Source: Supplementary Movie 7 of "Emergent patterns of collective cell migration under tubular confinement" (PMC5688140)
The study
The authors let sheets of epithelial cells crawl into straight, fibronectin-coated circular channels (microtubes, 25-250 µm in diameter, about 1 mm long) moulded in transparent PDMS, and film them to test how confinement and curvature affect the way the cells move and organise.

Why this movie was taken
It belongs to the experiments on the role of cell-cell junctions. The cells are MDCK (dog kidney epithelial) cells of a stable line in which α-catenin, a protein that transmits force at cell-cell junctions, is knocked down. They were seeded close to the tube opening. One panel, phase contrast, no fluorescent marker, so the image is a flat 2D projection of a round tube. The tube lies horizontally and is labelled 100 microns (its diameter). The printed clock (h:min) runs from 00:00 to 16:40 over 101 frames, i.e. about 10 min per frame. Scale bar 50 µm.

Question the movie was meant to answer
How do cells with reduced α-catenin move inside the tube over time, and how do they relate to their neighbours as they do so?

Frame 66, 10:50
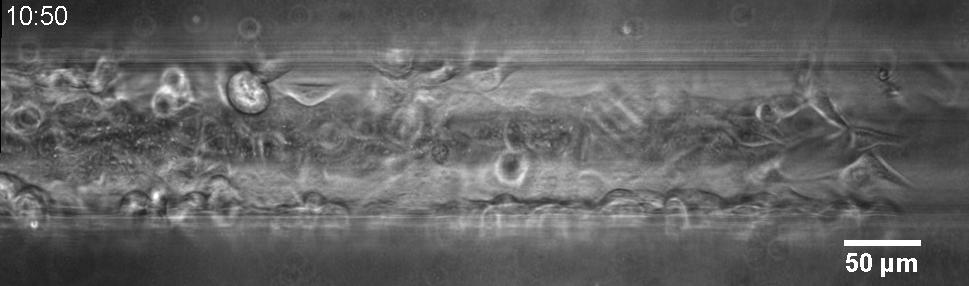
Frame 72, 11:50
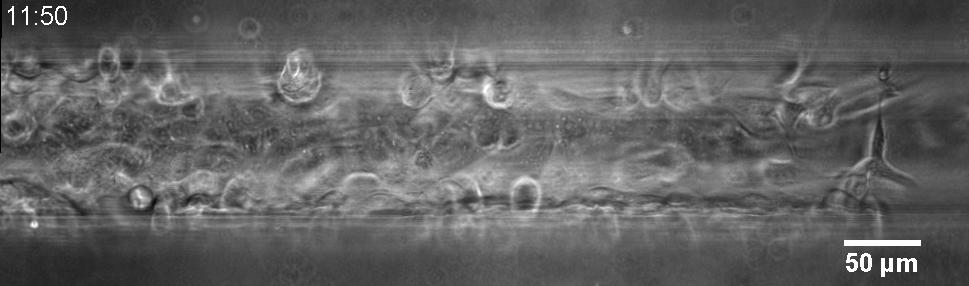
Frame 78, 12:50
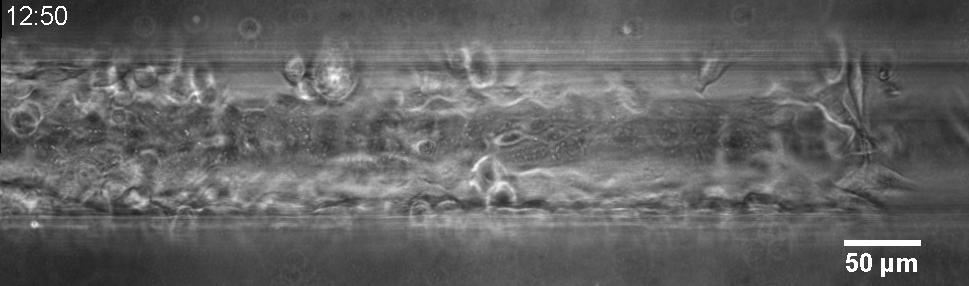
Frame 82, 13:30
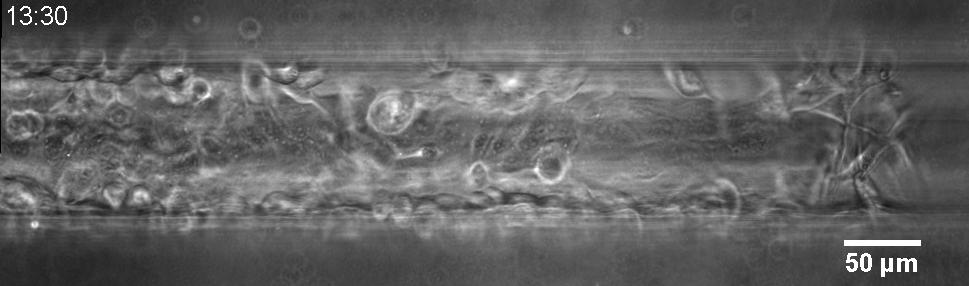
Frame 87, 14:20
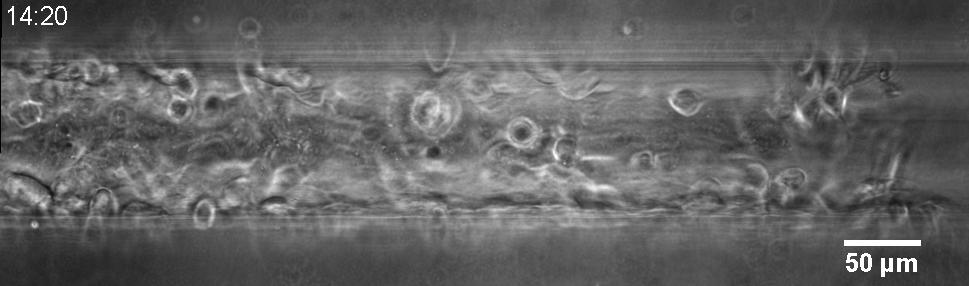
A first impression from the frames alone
Transverse front cells may be strands suspended across the lumen rather than cells wrapped around the wall. Seen: from 11:20 front cells lie straight across the tube. The tripod at 11:50 and the narrow cells at 13:20-13:40 look fairly sharp over most of the projected diameter. Geometry: a process following a 100 µm round wall from one flank through the floor or roof changes height by about 50 µm, so part of it should blur unless the depth of field is very large. Inference: some of these cells may be stretched between opposite walls through the lumen. With weak neighbour coupling, cells anchored on two walls could be left as cables that later snap back. This differs from the notes' reading of cells following curved-wall adhesions, and would also explain the straightness and the later collapse.

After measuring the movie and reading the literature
Crosswise cells at tube front: height unknown
In one movie, front cells with weakened junctions stretch across the tube for about two and a half hours and then fall back to its sides, but a single flat phase image cannot show whether they hang through the open middle or lie along the curved wall.

The claim needs a measurement this movie cannot give: the height of each strand, from a z-stack, or its recoil after cutting. Everything below rests on one event in one alpha-catenin knockdown tube, with no second knockdown movie to test repetition.

What is seen is real. Front cells turn across the tube at frames 68-70, form a tripod at 70-74, meet in a column at 76-81 and a network of threads at 82-83, then disappear by 85-86, leaving cells at both flanks. Drift is excluded. The extent was overstated: single strands span 47-60% of the projected diameter, and only the multi-cell column spans about 96%.

The first reader argued that a wall-following process must rise about 50 µm and blur. A round wall is nearly flat along its lowest line, so the tripod leg and the frame 83 strand would change height by only 12-13 µm. The strands at frames 78 and 80, which reach the flank, would change by about 48 µm. Sharpness then gives a mixed answer. Compared with wall-lining cells of equal contrast, 27 of 35 strand points are ordinary, and 5 of 7 strands; two strands (frames 73 and 78) are softer, near the 11th-12th percentile. The measure responds to one pixel of added blur, though one of eight hazy controls escaped it. The frame 78 strand softens toward the flank, as a wall path predicts; frame 80 does not clearly do so, which counts against my reading, and the softness at frame 73 is unexplained. Straightness has no power: both paths differ by under a third of a pixel.

The paper leans toward the wall. Basal actin of knockdown cells in a 100 µm tube shows a crosswise front band, and phase data are unwrapped as if cells lie on the wall. A wild-type 250 µm front also has a transverse band, so crosswise front actin is not special to knockdown. The text says these sheets break apart; I found no mention of strands across the lumen.

Cells lifting off concave surfaces are known: stem cells in pits hold on by peripheral legs, and MDCK monolayers detach inside tubes. What remains new is only the live sequence at one front.

My inference: mainly wall-following or locally lifted cells about 60%, true suspension about 20%, floor and roof cells overlapping in projection about 20%. Tension, adhesion and the role of weak junctions are untested.

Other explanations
A. Suspension from wall to wall through the lumen (about 20%). For: taut look, nodes near the axis at f76-81, column about 96% of the width, no clean flank softening at f80, collapse to both flanks within about 20 min. Against: 2 of 7 strands are softer than wall cells, and no measurement separates this from a wall path; a flank-to-floor chord also changes height, so only a flank-to-flank chord would stay level.
B. Wall-attached cells at different heights (floor and roof) overlapping in projection to look like one column or net (about 20%). For: the column is made of several cells; threads cross at f72-74 and f82-83; mixed sharpness among strands. Against: crossing processes look similarly sharp, a weak test.
C. Drift or image artefact: rejected (debris shift <1 px; smooth change over about 16 frames).
D. Debris as sole anchor: some threads end on it (f72-75, f81-85), but the f78-80 column reaches the flank to its left.

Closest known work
Nearest: PMC5323878 (opened). Stem cells in concave pits 250-750 µm wide lift the body off and hold on by peripheral "legs", seen in 3D. Same: stretched cell anchored at separate points of a concave wall. Differs: single stem cells, spherical pits, no knockdown, no crossing of a tube.
PMC6398478 (opened): contractile MDCK monolayers detach from the inside of tubes. Differs: closed monolayers, no junction knockdown, no strands reported in passages read.
PMC5688140 (source, opened): Fig. 7b and the break-apart statement.
Vedula et al. 2014 epithelial bridges: seen only as a citation, not opened. PMC6162274, PMC8505749: abstracts only.
Left as new: only the live sequence of crosswise stretching and withdrawal at one knockdown front. Suspension itself is unproven.

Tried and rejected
Edge width: gave about 2 px even for a hazy bar, so it cannot detect defocus; dropped. Whole-row band ratio: replaced by local patches with controls, then by contrast-matched patches because the ratio falls as contrast rises. This matching turned "strands equal wall cells" into "5 of 7 do, 2 of 7 are softer". Line versus helix: no power. Wall scratches, 1.4-4 px wide: a poor focus gauge because they run along the tube. Depth of field covering the whole tube: not supported, since hazy objects are present. Drift: excluded.

